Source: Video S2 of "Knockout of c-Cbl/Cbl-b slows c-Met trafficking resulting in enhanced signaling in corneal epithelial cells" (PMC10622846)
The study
The authors use telomerase-immortalized human corneal epithelial cells (hTCEpi) carrying Cas9 only (control) or with the E3 ubiquitin ligases c-Cbl and Cbl-b both knocked out by CRISPR (double knockout, DKO). They test what these ligases do in the response of the receptor c-Met to its ligand, hepatocyte growth factor (HGF).

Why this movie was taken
It is one of four movies of an in vitro wound healing assay. Cells were grown around a 2 mm silicone plug to about 95% confluency and serum starved; the plug was then removed to leave a round cell-free area. Cells were kept with or without 50 ng/ml HGF. The file has no condition label, so it is unsure whether these are Cas9 or DKO cells and whether HGF was added. Single panel, brightfield, 4× objective, no fluorescent marker. One image every 15 min for 24 h; the clock shows hours:minutes. Scale bar 500 µm.

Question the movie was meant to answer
How does the cell-free area change over 24 h in this condition, and at what pace?

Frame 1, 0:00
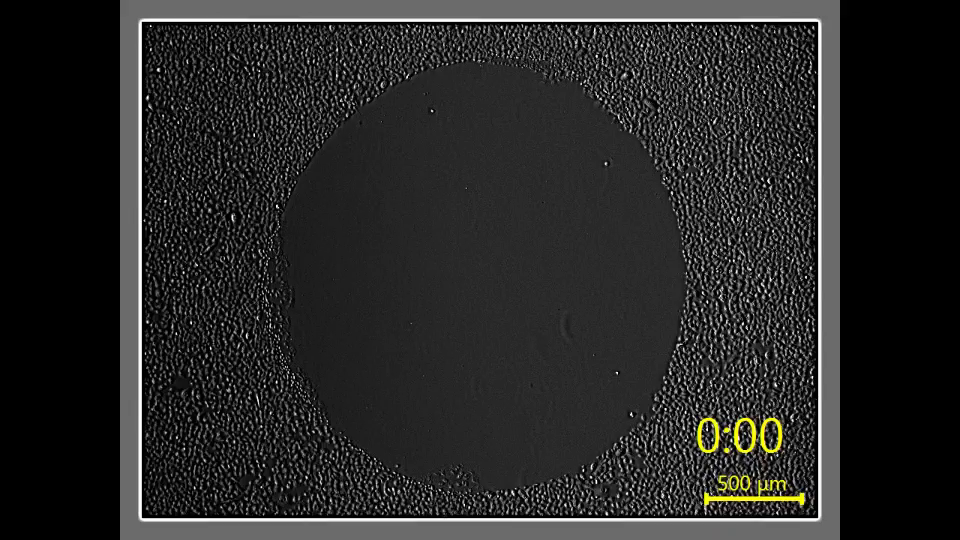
The system is a sheet of human corneal epithelial cells facing a round patch of bare substrate about 2 mm across, which the silicone plug kept free of cells. In the cornea, such epithelia resurface a defect mainly by migration: edge cells push out Rac-driven lamellipodia, and cells behind follow through cadherin junctions, with proliferation replenishing the sheet later. HGF, made in the cornea largely by stromal keratocytes, promotes this by activating c-Met, which signals through ERK and PI3K–Akt. In other cells, Cbl ligases ubiquitinate active c-Met and send it toward lysosomes, so losing both could prolong the signal. The assay asks whether that changes closure, but this file does not reveal genotype or HGF treatment.

At 0:00 the cells have not visibly begun to invade. They form a dense, cobblestone-like sheet, and its margin still follows the plug's outline, with no protruding fingers of cells. Only small gaps interrupt the sheet, consistent with near-confluency, and a loosened patch sits at the lower rim, perhaps disturbed as the plug came out. Because the plug excluded cells rather than scraping them away, the main cue is probably the newly free edge, with little cell damage. Serum starvation should also keep background growth-factor signalling low.

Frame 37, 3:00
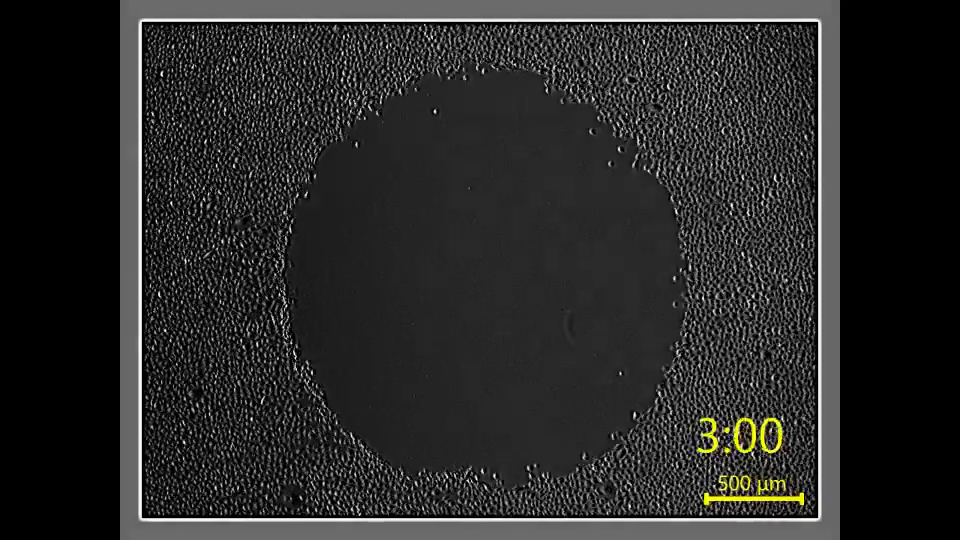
The epithelial sheet has moved from a lag into active migration. For about the first two hours its margin stays nearly smooth while the edge cells probably polarise, rebuild their actin and form new integrin adhesions. From about 2:00, and clearly by 2:30, single cells and small groups push past their neighbours, first along the upper rim, leaving a scalloped front by 3:00. The net gain is still small, roughly 30–50 µm along most of the rim and only about 10 µm on the right, so some 93% of the space remains bare.

The sheet has also covered the loosened patch at the lower rim. Cells behind the front stay packed, but a few edge cells have already let go: two leave the right-hand margin at about 2:45, and others stand free at the upper right. Shedding therefore starts alongside the collective advance, though thin lamellae linking these cells back could be invisible at 4×. HGF–c-Met signalling can loosen junctions and favour such leaders, but a free edge alone can too, so the condition remains open.

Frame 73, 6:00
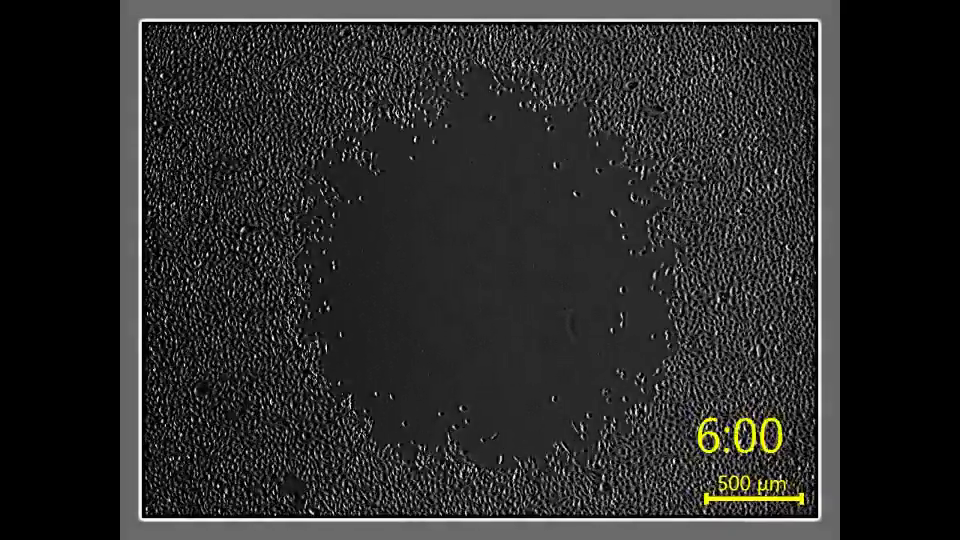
The epithelial edge is now partly scattering, with individual cells leaving the sheet and crawling into the open space ahead of a slower collective front. One cell that began at the right-hand margin advances inward almost steadily by roughly 260 µm in 3 h, nearly 90 µm/h. The continuous margin behind it gains only some 60–70 µm. Such straight, persistent travel suggests stable front–rear polarity, probably Rac-driven protrusion ahead and myosin-powered retraction behind.

Until about 4:30 the upper and left rims gain the most cover, with finger-like groups at the upper left. The right and lower-right sheet lags, although pioneers detach there early, so shedding scouts and advancing cover are separable. By 6:00 the margin is ragged almost all round, with looser, often elongated cells behind the pioneers, and about 76% of the space remains bare.

HGF, also called scatter factor, drives such behaviour through c-Met in other epithelia. Here it is not diagnostic: cells also leave the edge singly by 6:00 in the study's three other wounds, although presumably two of the four conditions lack HGF. Autocrine EGFR signalling or low crowding could suffice, and genotype remains undetermined.

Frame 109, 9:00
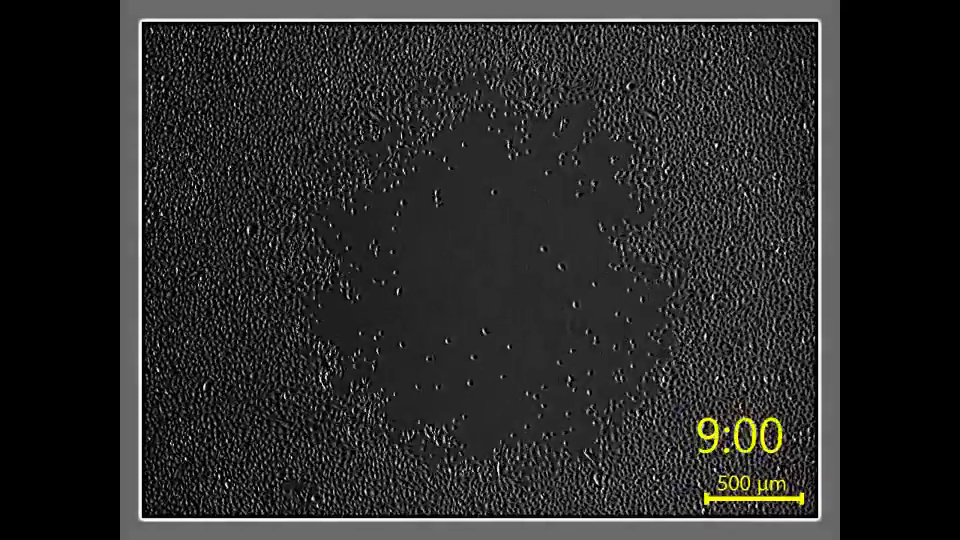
The epithelium is now feeding the wound mainly by dispersal: many more edge cells detach and migrate alone, while the cohesive sheet gains little. Along the right flank the packed margin moves only about 40 µm from 6:00 to 9:00, yet dozens of cells spread out ahead of it. Cells streaming off the lower rim become conspicuous by about 7:30. At the upper left a loose belt of cells brings the largest gain in cover, roughly 150 µm. Only a core about 0.65 mm across remains untouched.

The pioneers stay fast and directed. Cells that can be followed through the whole interval cover about 250–430 µm, or 80–145 µm/h, mostly inward. These headings and their wide spacing suggest contact inhibition of locomotion, in which cells repolarise away from neighbours, though lower crowding ahead could also steer them.

Fast scouts do not mean fast closure: about 62% of the space is still bare, and area loss slows from roughly 7 to 4 percentage points per hour, because thinly spread cells cover little ground. Such scattering requires looser cadherin contacts, but since all four of the study's wounds scatter it points to neither HGF nor Cbl status. Divisions are not resolvable here, so migration best explains the gain.

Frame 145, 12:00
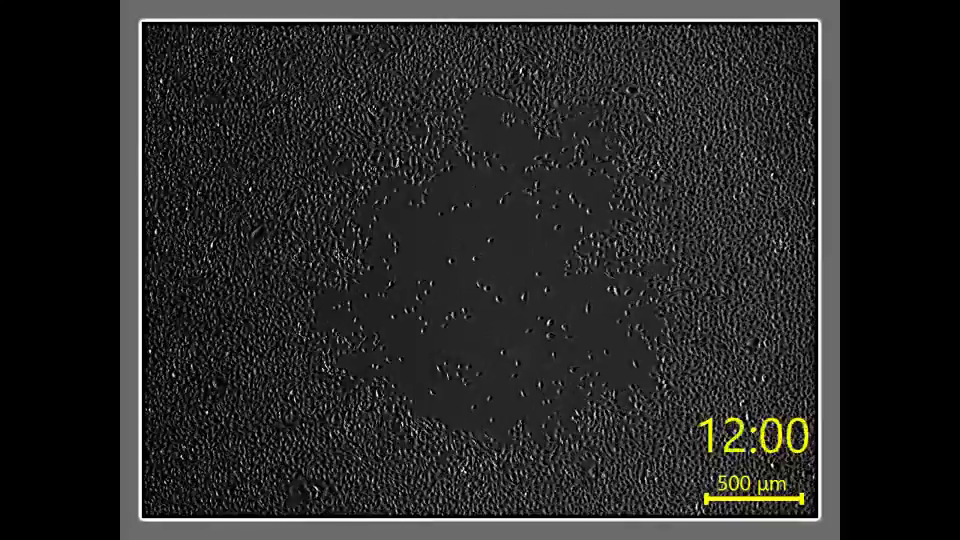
The epithelium is now turning its scouts into territory: loose pioneers thicken into multicellular fronts as cells arrive behind them. From about 10:30 a group on the right flank grows into a broad tongue that pushes inward by roughly 200 µm, and the upper-left belt of scattered cells fills into near-continuous cover. Just below the tongue, the packed margin barely moves, and bare substrate opens behind cells that have left it. By 12:00 solitary cells reach the centre, so the untouched core of 9:00 is gone, yet about half the original space still lacks continuous cover. Area loss dips to about 3 percentage points per hour before 10:30, then recovers to nearly 5 as infilling takes hold, while pioneers still travel at about 110 µm/h.

Infilling suggests that cells loosen cadherin contacts reversibly and may rejoin, though junctions are invisible here. The jagged margin argues against a wound-wide actin purse string and for crawling. Sustained dispersal needs continued motility signalling, but its source, whether HGF–c-Met or autocrine EGFR ligands, and Cbl status cannot be read from it.

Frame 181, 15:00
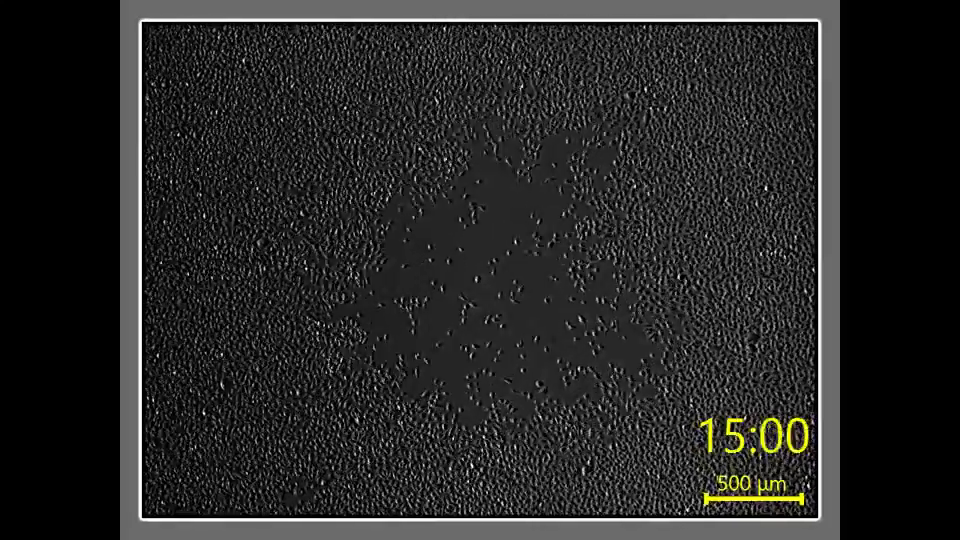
The epithelium is closing the space mostly by infilling: migrating cells make islands and strands between the fronts, which break the open area into smaller pockets. The bay below the right-hand tongue shows this best. Loose cells emerge from its flank from about 12:30 and, by 15:00, populate most of what was bare, while its deepest packed margin hardly moves. The upper and lower rims gain roughly 130–140 µm, and cells in the lower half line up in short chains, so the fronts still move more slowly than the pioneers did.

A little under two-fifths of the original space remains uncovered, spread from the upper centre down through the lower half, with the lower right furthest behind. Encounters between pioneers probably slow their net travel as cells repolarise or re-adhere: loose cells now move at about 70 µm/h, against about 80 µm/h over the previous six hours. The deeper sheet stays dense apart from a small gap at the lower left present from the start, so spreading, and perhaps unresolved divisions, may help supply area.

Where HGF is present, c-Cbl normally ubiquitinates c-Met and targets it for degradation [PMC9365936]. Persistent migration could then reflect impaired degradation, lasting transcription or EGFR signalling. Without HGF it would rest on other signals, so treatment and genotype stay open.

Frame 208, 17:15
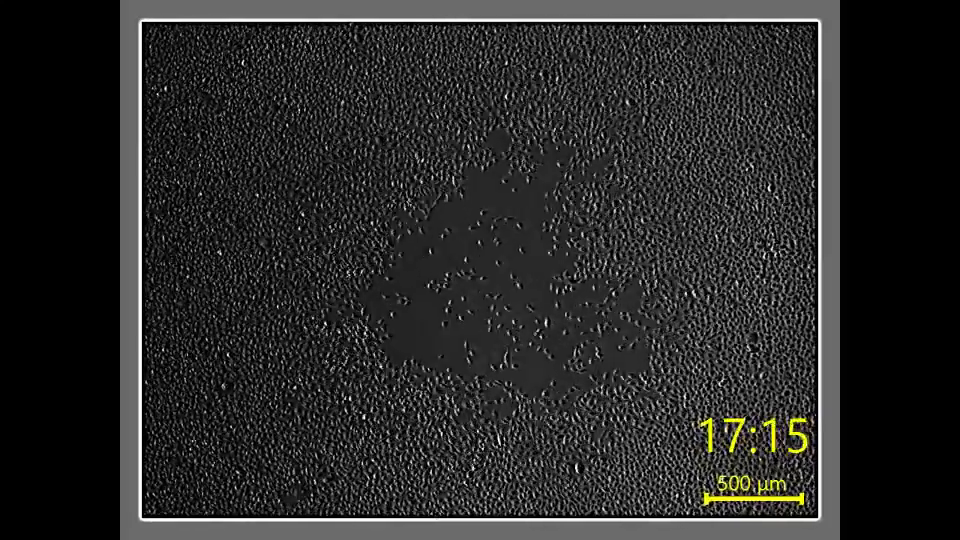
The epithelium is shifting from dispersal to consolidation, as the dense cover behind the scouts advances and absorbs loose cells. Along the left and lower rims, this cover gains about 100–150 µm in just over two hours, with more gain in the narrow left-hand cleft, where cells converge from both flanks. At the upper and lower rims, cells pinch off small bare pockets instead of closing one shrinking circle.

The lower-right bay lags: its edge gains only about 60 µm and a bare pocket persists, although loose cells crawl beside it. Migrants there are probably repolarising at each encounter, so motility does not translate directly into lasting cover. Re-formed cadherin contacts could stabilise the denser fronts, but crowding from behind would look similar.

By eye, roughly 30% of the original space remains uncovered. Closure therefore continues steadily, with no obvious stall that would suggest waning motogenic signalling; Cbl status remains undetermined.

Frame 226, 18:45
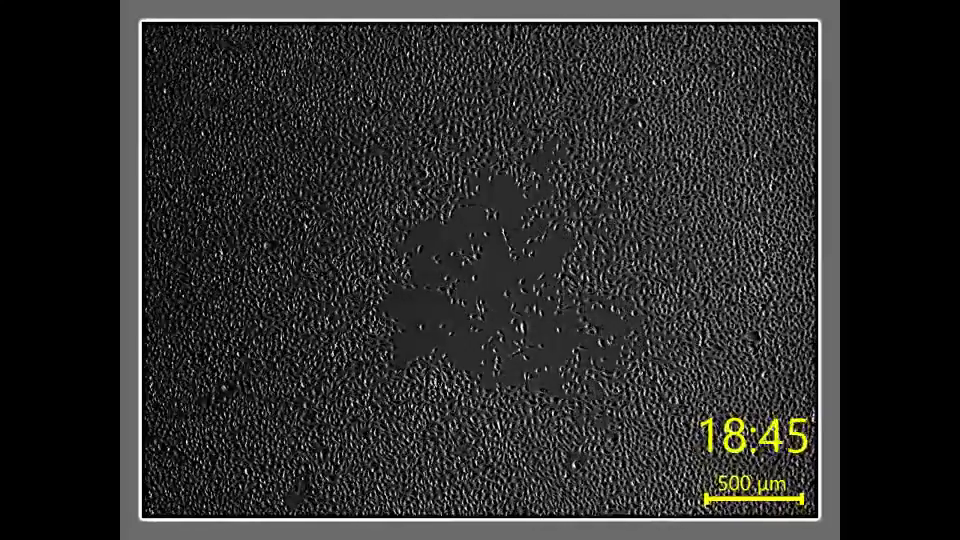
The epithelium now gains cover faster than at any time since 6:00, because loose cells are being absorbed into dense fronts. Bare space falls from about 28% to roughly one-fifth of the original in 1.5 h, over 5 percentage points per hour, and the number of well-isolated cells drops by more than half. The upper-right and left fronts gain most, about 115–125 µm, and the left-hand recess shortens by roughly 100 µm. Scouts that earlier only scattered now probably supply ready-made cover once followers reach them.

The lower-right bay shares in this: from about 17:45, loose cells and the dense cover behind them narrow the pocket that lagged at 17:15, so local motility was not lost. Its deepest part is still partly bare at 18:45. Small pockets pinched off at the upper and lower rims fill, although one at the upper right persists. Cells probably enter these from several sides, so each needs to travel only a short distance.

The dense tip of the right-hand tongue advances little, perhaps because its front cells keep leaving as scouts before followers replace them. Migrants still cross the centre singly or in short chains. Scattering followed by infilling does not show whether HGF is present or whether Cbl loss prolongs c-Met signalling.

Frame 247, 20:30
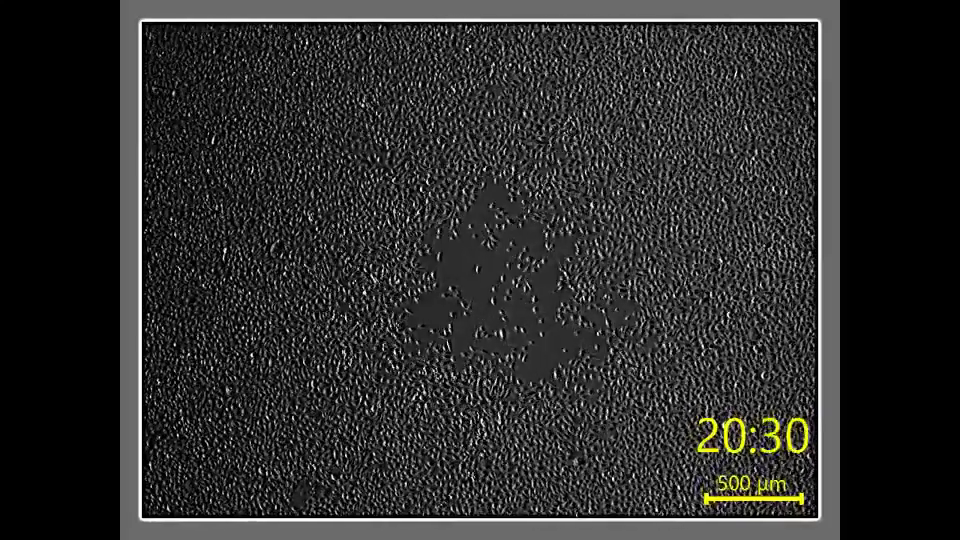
The epithelium is closing its last open region from all round, as strings of cells span the centre while the dense cover behind them advances. The upper-left and left fronts each gain roughly 100–120 µm in 1.75 h, and the left recess keeps shortening at about 75 µm/h, much as before. Cells fill the detached pocket at the upper right by about 20:15. By 20:30, strings of cells partly divide the upper bare area from the lower ones. This subdivision keeps many free edges facing bare substrate, which probably lets closure continue even though crowded cells travel less far.

The right-hand bay is slower. Its deepest edge gains only tens of micrometres, and loose cells still occupy it.

About 13% of the original space remains. Area loss eases from over 5 to under 4 percentage points per hour, partly because the free edge is shortening. Loose cells also move more slowly, at about 50 µm/h against some 80 µm/h between 6:00 and 12:00. Crowding and repeated contacts are the likeliest brake, but fading motility signals would look similar, so this reveals neither Cbl status nor c-Met activity.

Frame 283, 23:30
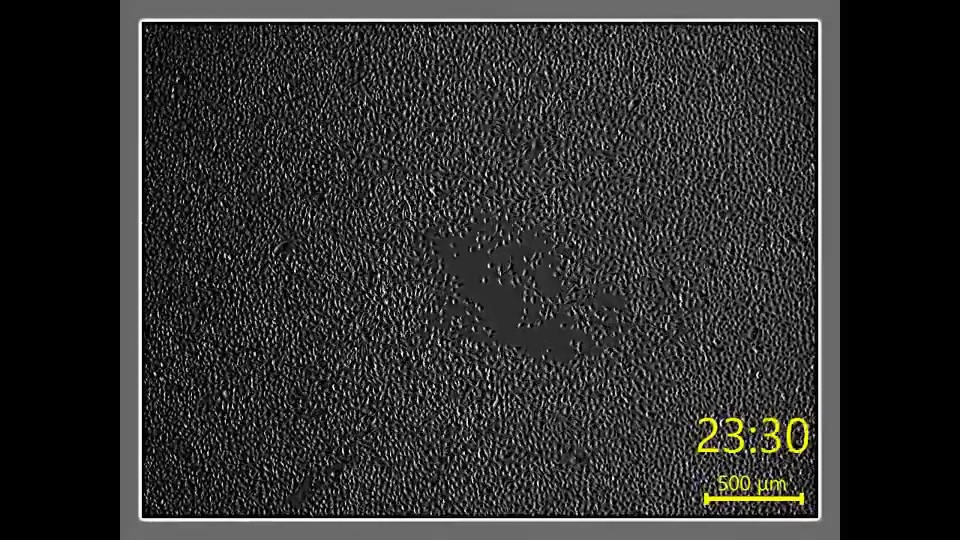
The epithelium is approaching closure but will probably not finish by 24 h. Bare space has fallen from about 13% to 7% of the original area, at under 2 percentage points per hour, half the previous rate. The upper front still gains roughly 130–180 µm in 3 h and the lower one about 90–130 µm. A shrinking free edge explains about half of the slowdown. The rest is slower advance per length of edge, as loose cells now make only about 45 µm/h; crowding probably causes much of this, though waning signals are possible.

Cells fill the left recess, leaving an oblique cleft. The central strings of 20:30 prove mostly transient: by 23:00 they no longer divide the cleft, and cells cluster nearer its upper-right side. Contacts between migrants therefore probably remain labile, with lasting cover coming when cells join a dense front. The right-hand bay still lags, its small pocket persisting despite nearby cells.

Coverage is thus nearly complete after dispersal and infilling. Persistent single-cell motility does not identify the condition, because cells scatter in all four of the study's wounds; Cbl status needs c-Met measurements.

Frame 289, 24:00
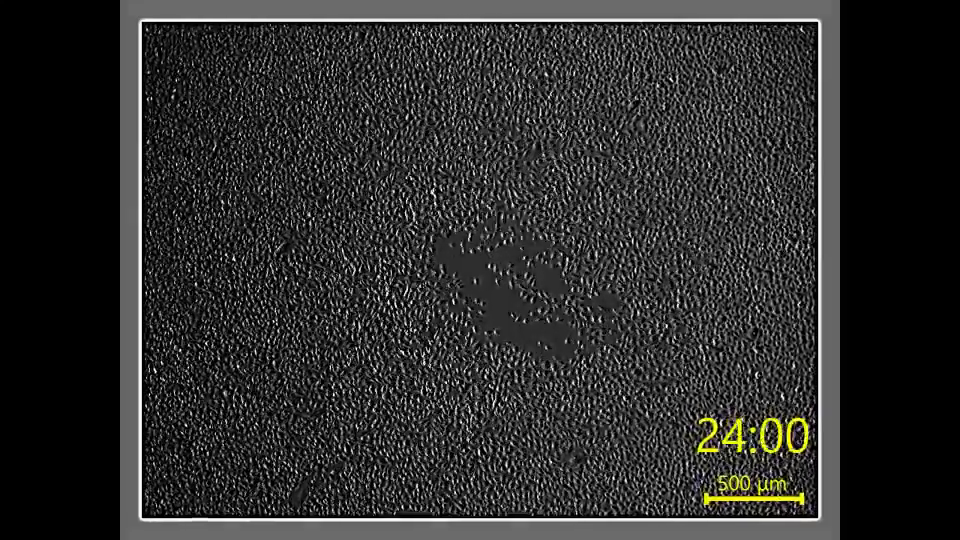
The epithelium ends the recording nearly, but not completely, closed, as the 23:30 note predicted. In this last half hour the cells change little: they fill in the lower-right end of the oblique cleft by some tens of micrometres, and loose cells along its lower-left flank look more closely packed. The upper part of the cleft stays open, with migrants rearranging inside it rather than adding lasting cover, and the right-hand pocket persists. This fits labile contacts between migrants, with cover stabilising mainly where they meet a dense front.

About 6–7% of the original space remains bare. Over 24 h the cells passed through a lag of roughly 2 h, fast dispersal, then steady infilling, with slower area loss as the free edge shortened and loose cells slowed. Spreading and unseen divisions may have helped. Of the study's other wounds, two are covered by about 12 and 19 h and one keeps about 10% bare. All scatter, so scattering does not reveal HGF. If HGF speeds closure as in skin wounds [PMC3899705], this rather slow wound is more likely untreated, but strong genotype effects could mislead that guess.

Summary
The corneal epithelial cells resurface a 2 mm bare circle by crawling, first scattering and then infilling. At 0:00 they form a dense sheet with a nearly smooth edge. After a lag of about 2 h, edge cells push inward, and the first detach just before 3:00. By 9:00 many migrate alone, typically at 80–145 µm/h, while the packed right-hand margin lags.

Scouts reach the centre by 12:00. Followers then build tongues and islands, and by 15:00 bare space is breaking into pockets. From about 17:15 dense cover absorbs loose cells. At 24:00 only an oblique cleft and a side pocket remain.

The ragged front fits lamellipodial crawling rather than a wound-wide actin purse string. Cadherin contacts are probably loosened reversibly, although neither actin nor junctions are visible. Scattering is not evidence for HGF: cells do the same in all four of the study's wounds, presumably two of them without it.

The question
The cell-free area shrinks almost to closure. About 97% remains at 2:00, 93% at 3:00, 76% at 6:00, 62% at 9:00, 50% at 12:00, 37% at 15:00, 28% at 17:15, 19% at 18:45, 13% at 20:30 and 6–7% at 24:00. The pace is uneven. Loss peaks near 7 percentage points per hour at 4:30–6:00, dips to about 3 while cells are dispersed at 9:00–10:30, runs at 4–5 until 17:15, and exceeds 5 as scouts are absorbed by 18:45. It falls below 2 after 20:30. Converted to an equivalent circle, the inward pace is about 20–40 µm/h until 17:15, then 50–60, then about 30. The late slowdown thus reflects both a shorter edge and slower cells. The 0:00, 9:00, 15:00, 18:45 and 24:00 frames show this best. The movie answers clearly for course and near-closure; mid-course areas are uncertain by 2–3 points because scattered cells blur the edge.

It does not show what HGF or Cbl does. Two of the other wounds close much sooner (about 12 and 19 h) and one later, so this is a slower condition, perhaps without HGF; my confidence is low.

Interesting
First, pioneers scatter and are later absorbed into dense cover (9:00–20:30), and area loss is slowest when dispersal is at its height. This could be a reversible loss of cohesion rather than a lasting mesenchymal switch. I am confident of the sequence, but not of the mechanism. Live E-cadherin imaging with single-cell tracking, with and without a c-Met inhibitor, would test it.

Second, loose cells slow steadily, from about 80 µm/h before 12:00 to about 45 µm/h after 20:30, and the right and lower-right region lags, leaving a pocket to the end. Local crowding, weaker follower recruitment, fading signals or uneven substrate could explain this. I am fairly sure of both trends, though linking cells is less reliable in crowded areas. Replicate wounds, traction force maps and local ERK reporters could separate these causes.

Third, a small gap in the sheet at the lower left seems to persist throughout and looks elongated at 24:00, while a far larger space nearly closes. Tension toward the wound might hold it open, but a substrate flaw is equally possible; my confidence is low. Higher magnification, matrix staining and myosin inhibition would help.

